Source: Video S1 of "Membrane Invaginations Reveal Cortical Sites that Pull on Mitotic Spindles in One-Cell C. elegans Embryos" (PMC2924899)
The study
The authors film living one-cell C. elegans embryos to study the forces that act between the cell cortex and the mitotic spindle. They weaken the acto-myosin cortex, mainly by partial RNAi against the non-muscle myosin NMY-2, and watch the cell edge with fluorescent markers.

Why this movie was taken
It follows two polarity proteins in an embryo with a weakened cortex. The embryo expresses PAR-2::GFP (green) and PAR-6::mCherry (red) and comes from a worm given nmy-2(RNAi) for 23 h. Single panel with the two colours overlaid; overlap looks yellow to orange. One frame every 20 s, shown at 10 frames per second (200× real time); 37 frames, so about 12 min if none are missing. No clock, scale bar or labels in the frames. The paper's general imaging method is spinning disc confocal; the microscope for this movie is not stated separately, nor is the embryo's orientation.

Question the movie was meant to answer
When NMY-2 is partly depleted, where are PAR-2 and PAR-6 over time, and does the shape or behaviour of the cell edge change, and if so where and when?

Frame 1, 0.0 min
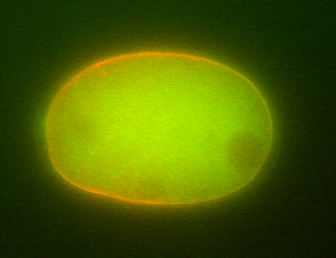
The one-cell C. elegans embryo is a polarising cell under an acto-myosin cortex. Normally a cue from the sperm centrosomes loosens the cortex at the future posterior, and NMY-2-driven flow carries PAR-6, with PAR-3 and PKC-3, toward the anterior. PAR-2 then loads onto the cleared membrane, and mutual exclusion holds the boundary. The same cortex resists the microtubule-linked motors that later pull on the spindle poles from the membrane. Partial NMY-2 depletion therefore tests two things: whether the PAR domains still form, and whether a softer cell edge yields to those pulling forces.

This embryo appears to be in interphase or early prophase, with polarity only beginning. A round nucleus that excludes both proteins sits close to one end, probably the sperm pronucleus marking the posterior; a vaguer dim area toward the other end could be the oocyte pronucleus out of focus. PAR-6 still lines the whole cortex, but it is thinner around the pronuclear end and richest along the flanks of the opposite half, suggesting that clearing has started. PAR-2 is mostly cytoplasmic, with no distinct cortical domain yet. The cell edge is smooth, without ruffles or a pseudocleavage furrow, which fits weak contractility but could also reflect the early stage.

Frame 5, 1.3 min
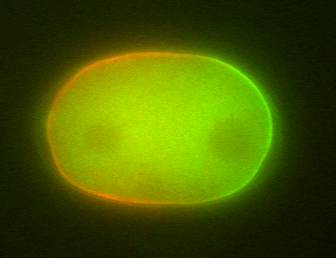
The embryo breaks symmetry here: PAR-2 moves from the cytoplasm onto the posterior cortex as PAR-6 gives way there. PAR-2 is faint along the pole at 1.0 min, then forms a continuous cap over roughly the posterior 30% of embryo length by 1.3 min, while PAR-6 remains on the anterior cortex. Two opposed domains can therefore start to form with reduced NMY-2, although this alone does not show that residual flow made them: zygotes lacking cortical flow also form PAR domains, more slowly (PMC3785961). PAR-2 brightens across the whole cap almost together rather than visibly spreading from a point, which suggests recruitment from the cytoplasm onto membrane where PAR-6/PKC-3 had already thinned. Residual flow or microtubule-protected PAR-2 loading, known from other work, could have started this. The pronuclei move only about 2% of embryo length in the same 20 s, so a long gap in the recording is unlikely to explain the abrupt rise.

The vague anterior area is now a clearer round nucleus, supporting the oocyte pronucleus reading. It moves toward the centre while the presumed sperm pronucleus leaves the posterior cortex, probably on centrosomal microtubules. The cell edge stays smooth, with slight flattening but no deep furrow or inward pulling.

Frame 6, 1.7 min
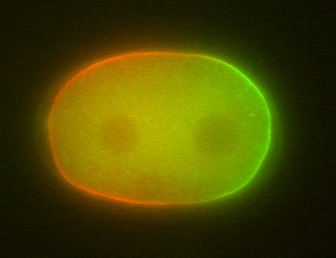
The two pronuclei are converging. In 20 s each moves inward by roughly 7% of the embryo's length, and the space between them shrinks by about a quarter. In other one-cell embryos, dynein draws the oocyte pronucleus along microtubules of the sperm asters, while the sperm pronucleus moves inward with its centrosomes. The near-equal approach here fits that machinery, which suggests it works despite the weakened cortex, though neither asters nor dynein are labelled.

The PAR domains are being maintained more than enlarged: PAR-2 keeps its posterior cap, PAR-6 stays on the anterior cortex, and their boundary barely shifts over these 20 s. Mutual exclusion probably holds it. Cytoplasmic PAR-2 looks dimmer, but the empty background dims with it, so most of that drop is display scaling rather than depletion of the cytoplasmic pool. The cell edge remains smooth, with no inward pulling at either pole; strong spindle forces would be expected only later.

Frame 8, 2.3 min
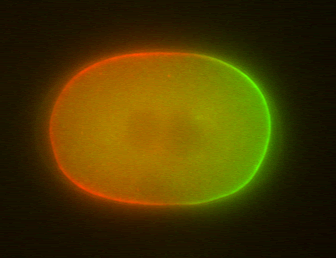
The pronuclei complete their approach near the cell's centre. They close most of the gap in the first 20 s, each moving inward by about 10% of embryo length. The oocyte pronucleus then almost stops while the sperm pronucleus advances a little further, until their edges are practically touching. The rapid final approach fits dynein pulling along sperm-aster microtubules. Wild-type pronuclei usually meet nearer the posterior; reduced NMY-2 activity may explain this central position, though this embryo has no control beside it.

A small PAR-2 cluster appears at the posterior edge of the sperm pronucleus, then dims while staying beside it as it moves. It may lie near a centrosome, since PAR-2 binds microtubules and can gather transiently around the centrosome (PMC3785961), but it could be another structure drifting out of focus.

The PAR-2 domain begins to expand toward the anterior, and unevenly. By 2.3 min its edge has advanced by about 8% of embryo length along one flank while barely moving on the other, so the boundary with PAR-6 is becoming oblique. The cell edge remains smooth, so pronuclear migration has not visibly pulled the weakened cortex inward.

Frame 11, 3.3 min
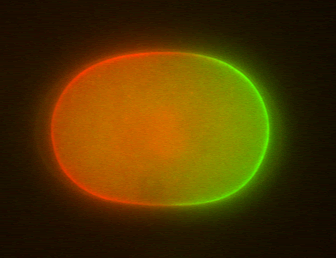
The pronuclei meet and the cell probably enters mitosis, with their nuclear envelopes becoming permeable. By 2.7 min the two dark nuclei form one oblique, joined area near the centre. Their exclusion of PAR-6 and PAR-2 weakens at 3.0 min, and by 3.3 min the same region goes from about 9% dimmer to 8% brighter in PAR-6 than the anterior cytoplasm. PAR-2 loses its exclusion but shows no matching enrichment. Soluble proteins are known to flood this space at envelope breakdown in other embryos, where few yolk granules displace them. In the study's companion movie an unrelated PH::GFP marker also brightens the nuclear space, so this need not be specific to PAR-6, although binding or nuclear import could contribute. Meeting to breakdown takes only about a minute here, which is quick, so frames may be missing.

The PAR-2 domain meanwhile keeps expanding, more along one flank than the other: its edge reaches about 56% of embryo length from the anterior on one side and 69% on the other. This tilts the boundary as PAR-6 gives ground. In wild type the PAR-2 domain already covers the posterior half and stays stable through this stage (PMC3080402), so late growth may reflect weak flow during establishment. The slight flattening along the cell edge rounds out to a smooth oval, perhaps as residual contractility relaxes. No inward pulling is visible yet.

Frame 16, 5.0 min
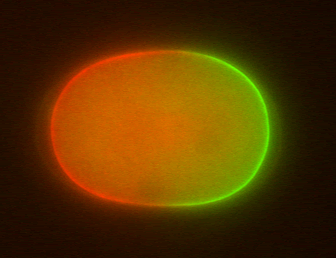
The cell is probably assembling its mitotic spindle and moving toward anaphase. The PAR-6-rich patch in the former nuclear region fades slowly, from about 13% to 9% above its surroundings, and is still distinct at 5.0 min, its posterior side reaching slightly farther back. PAR-6 may be mixing out as the spindle reorganises, though a focus change could contribute. A small PAR-6-poor area lies just behind the patch, faint from about 3.7 min, and by 4.7 to 5.0 min it is clear in both signals at roughly 70% of embryo length from the anterior. It may be the posterior spindle pole, whose dense centrosome and microtubules could exclude these proteins. A companion movie with PH::GFP shows the same arrangement, a bright nuclear patch flanked by dark zones, which supports this, but no spindle marker confirms it and no clear matching anterior area is visible here.

PAR-2 and PAR-6 keep their cortical domains, and the oblique boundary shifts by only about 1% of embryo length, so the PAR-2 expansion has nearly stopped and polarity holds into mitosis despite reduced NMY-2. The cell edge remains smooth. Any pulling on the spindle so far has not visibly drawn the weakened cortex inward; in other embryos these forces peak during anaphase.

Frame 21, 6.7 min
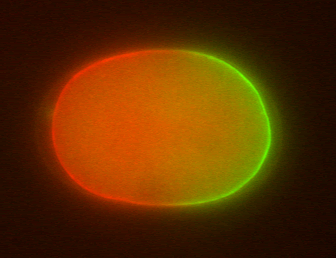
The weakened cortex begins to yield, and it does so within the PAR-2 domain. From 5.7 min the posterior end loses its even curve, with one flank flattening and the pole becoming slightly pointed. By 6.0 to 6.3 min the opposite flank flattens and gains a tiny PAR-2-bright kink. By 6.7 min that flank is rounder, while the first is shallowly indented with a small bright speck just inside.

These local, reversible changes fit motors tugging membrane inward toward the posterior spindle pole, where pulling is stronger in other embryos. They begin about 2.3 min after presumed envelope breakdown, near anaphase. The switch between flanks might reflect spindle rocking, but 20 s sampling is too coarse to resolve this, and residual contractility could also contribute. The PAR-2-bright spots probably mark folded membrane rather than extra recruitment.

The anterior PAR-6 edge shows no comparable kinks. The PAR boundary holds, and no cleavage furrow is visible.

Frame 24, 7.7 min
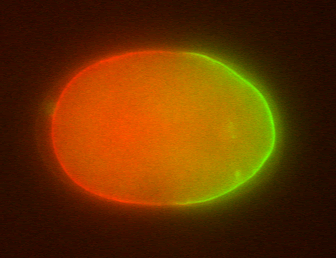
The posterior cortex now appears to give way as thin membrane strands, not just shallow dents. At 7.3 min a fine, broken PAR-2 streak, about 6% of embryo length, lies inside the flank that was indented earlier, slanting from near the cortex toward the presumed posterior spindle pole. This fits membrane being drawn into a tube by a dynein-based cortical motor pulling on an astral microtubule, with too little actomyosin to hold it flat. By 7.7 min that streak is gone; faint PAR-2 spots lie deeper, and another sits just inside the opposite flank. They could be tube pieces crossing the focal plane or released vesicles. PAR-2 on microtubules or endocytosis remain possible, since a continuous link to the cortex is not visible.

Both posterior flanks flatten by 7.7 min, leaving a more conical end, while the anterior PAR-6 edge stays smooth. That asymmetry matches stronger posterior pulling, probably in anaphase. The PAR boundary holds, and no furrow has formed.

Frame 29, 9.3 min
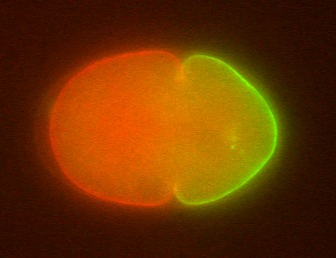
The cell begins cytokinesis as its weakened cortex undergoes the clearest inward pull. At 8.0 min a short PAR-2-bright spike projects inward from one posterior flank. By 8.3 min its base is a notch in the cell edge, the spike points toward a PAR-2 spot near the presumed posterior spindle pole, and fainter dots lie between them. This visible connection to the cortex, missing earlier, strengthens the case for membrane pulled by cortical motors on astral microtubules. The notch is gone by 8.7 min, but a faint detached streak still lies between spot and flank, and at 9.0 min a new PAR-2 dot sits just inside the same flank, so small pulls or leftover membrane persist there. The spot itself carries PAR-2 without PAR-6, like the strands, and could be detached membrane carried to the centrosome or PAR-2 bound there. The haze around it contains both proteins, so it is more likely a cytoplasmic zone near the pole.

A furrow starts at 8.0 to 8.3 min at the PAR-2/PAR-6 boundary, first clearly on the flank opposite the notch. Both sides ingress by 9.3 min, together spanning about 30% of the cell's width, so residual NMY-2 can probably still drive constriction. Both proteins meet at the furrow tips, probably on folded membrane. The posterior flanks stay flattened, while the anterior PAR-6 cortex remains smooth.

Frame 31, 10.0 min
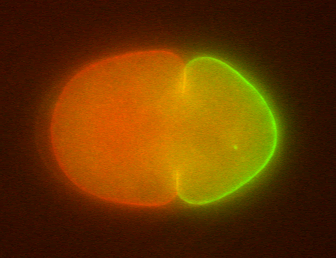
Cytokinesis is progressing steadily: the two sides of the furrow advance by similar amounts, and their combined depth grows from roughly 30% to half of the cell's width in 40 s. Residual NMY-2 in the contractile ring probably still drives this, even though the cortex was too weak to resist inward pulling earlier. Each side is now a thin line where the future anterior and posterior daughters' membranes lie back to back, so the PAR-6 and PAR-2 overlap there need not mean both occupy the same membrane. The cell-wide dip in PAR-2 at 9.7 min and recovery at 10.0 min accompany a single very bright cortical patch, so they are probably display scaling rather than a change in the protein.

That patch is a brief PAR-2-bright thickening beside the posterior pole at 9.7 min. It could be folded or bunched membrane, since no inward strand or notch accompanies it, suggesting that pulling on the membrane is fading as anaphase ends. The internal PAR-2 spot elongates at 9.7 min, then is compact again as the haze around it fades. It stays well away from the cortex, more like a lingering vesicle or membrane fragment than an attached tube. The posterior flanks remain flattened.

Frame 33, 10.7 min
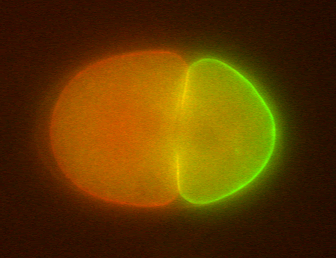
The contractile ring keeps separating an anterior from a posterior daughter, now most of the way across. The two sides lengthen by similar amounts, and their combined depth rises from about half to roughly 70% of the cell's width, the same pace as before. Residual NMY-2 can apparently sustain constriction without slowing. The division plane lies at about 56% of embryo length from the anterior, so the larger daughter inherits the PAR-6 cortex and the smaller one the PAR-2 cortex, as in wild type. Both proteins line the new interface, where this view cannot separate the two membranes. PAR-6's falling signal against a rising background suggests mCherry bleaching, so PAR-2's stronger share there is not clear recruitment.

The posterior daughter is probably rebuilding its nucleus: by 10.7 min a round area about 5% poorer in both proteins than the cytoplasm around it lies midway between the furrow and the posterior pole. No equally clear area is visible in the anterior daughter. The internal PAR-2 spot fades almost in place, through dispersal or loss of focus. No new inward strand forms, and one posterior flank rounds slightly, consistent with spindle pulling having eased.

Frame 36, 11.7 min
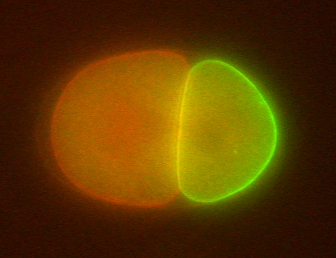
Cytokinesis closes across this focal plane, leaving two daughter cells pressed together along a gently curved interface. The furrow tips are still apart at 11.0 min, but the membrane is continuous from flank to flank by 11.3 min and remains so at 11.7 min. The residual NMY-2 therefore probably sufficed for full ring constriction, though final abscission cannot be judged here. PAR-6 still faintly lines the larger anterior daughter's outer cortex and PAR-2 the smaller posterior one's, so asymmetric inheritance survived the weakened cortex. PAR-6's cortical excess over the cytoplasm is now only about a fifth of its early value while PAR-2's is steady, through bleaching, real loss or both. The shared interface carries both signals, probably partly from two unresolved membranes. The round area poor in both proteins persists in the posterior daughter, strengthening the reading of a reforming nucleus.

The internal PAR-2 spot is nearly lost at 11.0 min, but a compact spot is back almost in place at 11.7 min. Its earlier fading was thus more likely drift out of focus than dispersal, unless this is another vesicle. No inward strand reaches the cortex, so clear membrane pulling stayed confined to the PAR-2 domain around presumed anaphase and ended as the cell divided.

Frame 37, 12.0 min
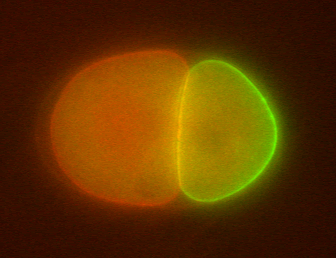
The two daughters hold their separation, and the interface between them neither regresses nor visibly shifts over these 20 s, so division looks stable despite reduced NMY-2. PAR-6 stays on the larger anterior daughter's outer cortex and PAR-2 on the smaller posterior one's. The interface shows relatively more PAR-6, but PAR-2 also dims across the whole posterior daughter in this single frame, most simply through display scaling, so this is not clear exchange of the two proteins there. The presumed posterior nucleus remains a round area poor in both proteins.

The internal PAR-2 spot is almost gone again, supporting movement through the focal plane, although dispersal remains possible. A faint PAR-2 fleck just inside one posterior flank at 11.7 min is replaced by a small bright point on the cortex. It could be a last bit of folded membrane flattening back, but without a notch or strand it is not evidence of renewed pulling. The posterior daughter keeps its slightly conical outline.

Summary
The one-cell embryo sorts its cortex into opposed PAR domains, and an acto-myosin layer normally holds the membrane against motors pulling on the spindle. Here, with NMY-2 reduced, PAR-6 lined the whole edge at first, thinnest at the presumed posterior. PAR-2 loaded over about the posterior 30% by 1.3 min. From 2.3 to 3.3 min its domain grew unevenly to nearly 40%, tilting the boundary, which then shifted only slightly and levelled out before cleavage. The pronuclei met near the centre by about 2.7 min, and their envelopes probably became permeable by 3.3 min. From 5.7 min, probably near anaphase, the PAR-2 cortex flattened and kinked. A PAR-2 streak lay inside it at 7.3 min, and an inward spike appeared at 8.0 min, with a notch at its base by 8.3 min. This fits dynein-based cortical motors drawing in membrane along astral microtubules, though neither is labelled. The furrow began at 8.0 to 8.3 min and crossed the focal plane by 11.3 min, so enough NMY-2 probably remained for constriction. A larger PAR-6 daughter and a smaller PAR-2 daughter remained, the latter probably with a reforming nucleus from 10.7 min.

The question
The movie answers this partly. Localisation is clear: PAR-6 is nearly all around at 0.0 min, then anterior, with PAR-2 posterior from 1.3 min through 12.0 min over a domain that expands before mitosis, and both signals at the daughters' interface. The edge does change: the PAR-2 domain flattens and kinks at 5.7–6.7 min and shows inward strands at 7.3–8.3 min, with small remnants to 9.0 min, while no comparable event is seen on the PAR-6 cortex. Only the 8.0–8.3 min frames show a strand joined to the cortex. A companion movie of the same RNAi with PH::GFP shows a posterior strand joined to the cortex for about a minute around furrow onset, supporting membrane identity. Another shows such strands after cytochalasin D and few or none once nocodazole is added, supporting dependence on microtubules. This movie alone cannot establish the cause, because it has no spindle marker or control embryo. One plane every 20 s, and PAR-6 cortical contrast that falls about fivefold by division, could also hide brief anterior strands.

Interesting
1. PAR-6, but not PAR-2, became enriched in the former nuclear region at 3.3 min and faded over about three minutes. PH::GFP brightens the nuclear space in a companion movie too, so general entry into yolk-poor space is plausible, and PAR-2's failure to accumulate may be the odder result. The enrichment seems real; the cause is uncertain. Swapping fluorophores, imaging free mCherry and adding a nuclear-envelope marker would test this.

2. A PAR-2 spot without PAR-6 lingered near the presumed posterior spindle pole, fading and returning until about 12 min. It could be membrane pulled from the cortex, an endocytic vesicle or PAR-2 at a centrosome. Membrane origin is only a guess. Fast z-stacks with membrane, endosome and centrosome markers could separate these.

3. The strands' posterior bias could reflect stronger pulling, a softer PAR-2 cortex, or both. The bias is fairly clear in this embryo, but its cause is open. After cytochalasin D in the companion movie, strands also appear outside the posterior, suggesting that cortical strength helps decide where they form. Equalising pulling by depleting GPR-1/2 or LET-99, with PAR domains checked, and measuring cortical tension by laser cutting would help distinguish these.

